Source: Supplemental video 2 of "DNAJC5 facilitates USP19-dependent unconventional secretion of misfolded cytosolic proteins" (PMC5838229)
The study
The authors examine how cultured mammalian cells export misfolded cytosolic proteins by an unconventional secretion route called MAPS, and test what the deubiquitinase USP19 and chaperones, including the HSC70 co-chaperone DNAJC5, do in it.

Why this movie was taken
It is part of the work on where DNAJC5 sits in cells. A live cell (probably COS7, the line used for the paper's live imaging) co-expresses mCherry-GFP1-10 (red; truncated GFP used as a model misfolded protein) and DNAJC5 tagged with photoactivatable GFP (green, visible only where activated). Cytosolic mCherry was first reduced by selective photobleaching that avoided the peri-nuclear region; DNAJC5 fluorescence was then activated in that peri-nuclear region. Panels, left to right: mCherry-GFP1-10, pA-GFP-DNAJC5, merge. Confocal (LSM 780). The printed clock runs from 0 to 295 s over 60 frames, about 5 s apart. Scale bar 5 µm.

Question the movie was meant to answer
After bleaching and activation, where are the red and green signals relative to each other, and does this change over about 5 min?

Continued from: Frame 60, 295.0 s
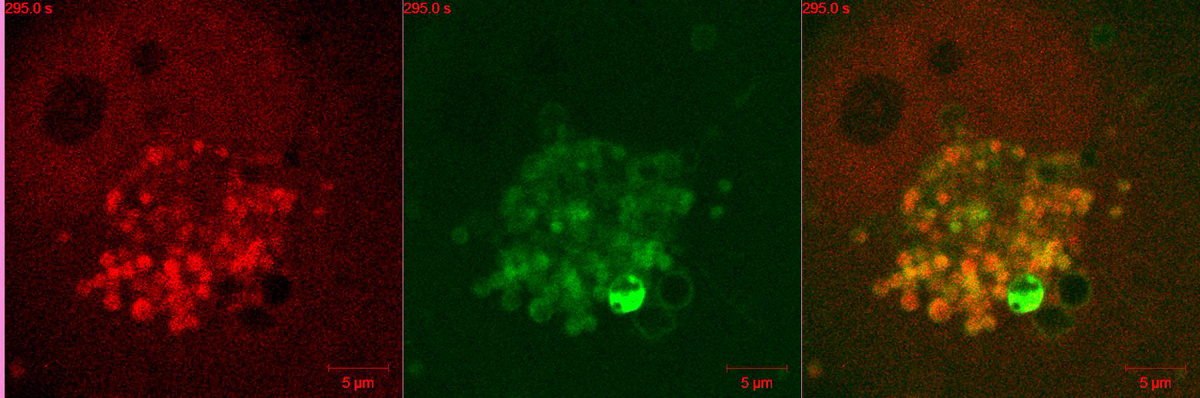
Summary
In MAPS, as known from other work, USP19 at the ER captures misfolded cytosolic proteins, and HSC70 with DNAJC5 guides them to a peri-nuclear compartment for release [PMC9127312]. Late endosomes were proposed as that compartment, but later work tied endolysosomal DNAJC5 to microautophagy and argued against endolysosomes as the MAPS intermediate [PMC9809949]. This cell holds its mCherry-GFP1-10 in a peri-nuclear crowd of roughly 1 µm vesicles, probably late endosomes or lysosomes: another cell from this study shows activated DNAJC5 in a similar crowd with Rab9. DNAJC5 shares the cluster and outlines some cargo bodies.

From 0 to 295 s the pool stays together while its members jostle. A few carriers travel with both labels: inward by 15 s, out and back at 105-120 s, inward one behind the other at 150-165 s, out and back at 200-245 s. One leaves a vacuole's edge at 175 s, parks about 7 µm away, returns by 260 s and leaves again after 280 s. Speeds of about 0.2-0.8 µm/s with pauses and reversals suggest opposing microtubule motors. Contacts were mostly transient, and the apparent merger at 160-170 s gave a spot no brighter than one vesicle. Larger DNAJC5-rimmed vacuoles exclude cargo throughout. I saw no clear secretion. Above background, the cluster's DNAJC5 dims by about 30% and its mCherry by about 10%, probably by bleaching.

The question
The movie answers it clearly at the level of vesicles. Cargo and DNAJC5 largely share the same peri-nuclear compartments from 0 s, and this does not change: leaving out the DNAJC5-packed body, their intensities correlate at about 0.8 at 0 s and 0.7-0.75 to the end, against 0.1-0.2 when one image is displaced. Movement together outside the crowd is the strongest evidence, because chance overlap would not travel. The overlap is incomplete: DNAJC5 also marks cargo-poor vacuoles, a tubule, tiny mobile specks and one densely labelled body, and the ratio varies between vesicles. Resolution only partly supports DNAJC5 on the membrane and cargo inside; in other work DNAJC5 is both on and inside endolysosomes [PMC9809949], and GFP inside an acidic lumen would be underseen. mCherry resists acid and can be cut from its partner in lysosomes [PMC3931630], so its signal need not mean intact cargo. One cell, with no organelle marker, cannot show that DNAJC5 loads or exports cargo.

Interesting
1. DNAJC5-rimmed vacuoles stay free of mCherry for 5 min beside cargo vesicles; the largest holds almost none, well below the cytosol. DNAJC5 may therefore be insufficient for loading, or these may be another endosome type. The exclusion is certain, its cause is not. Rab5, Rab7, Rab9 and LAMP1 markers, with a palmitoylation-deficient DNAJC5 as control, would help.

2. One roughly 3 µm body is packed with DNAJC5 but poor in cargo, and its dark inclusions change shape between 0 and 295 s. It could be a multivesicular endosome sorting DNAJC5 inward, or an overexpression aggregate. I am unsure; correlative electron microscopy and endogenously tagged DNAJC5 would discriminate.

3. The nucleus keeps more diffuse mCherry than the cytoplasm throughout, and it holds steady while the cytoplasm loses nearly a fifth. This suggests slow exchange after bleaching, possibly nuclear retention, although the nucleus may simply have been bleached less. Confidence is moderate. Pre-bleach images and bleaching the nucleus alone, while measuring recovery, would show whether it is a reservoir of misfolded protein that could later feed MAPS.

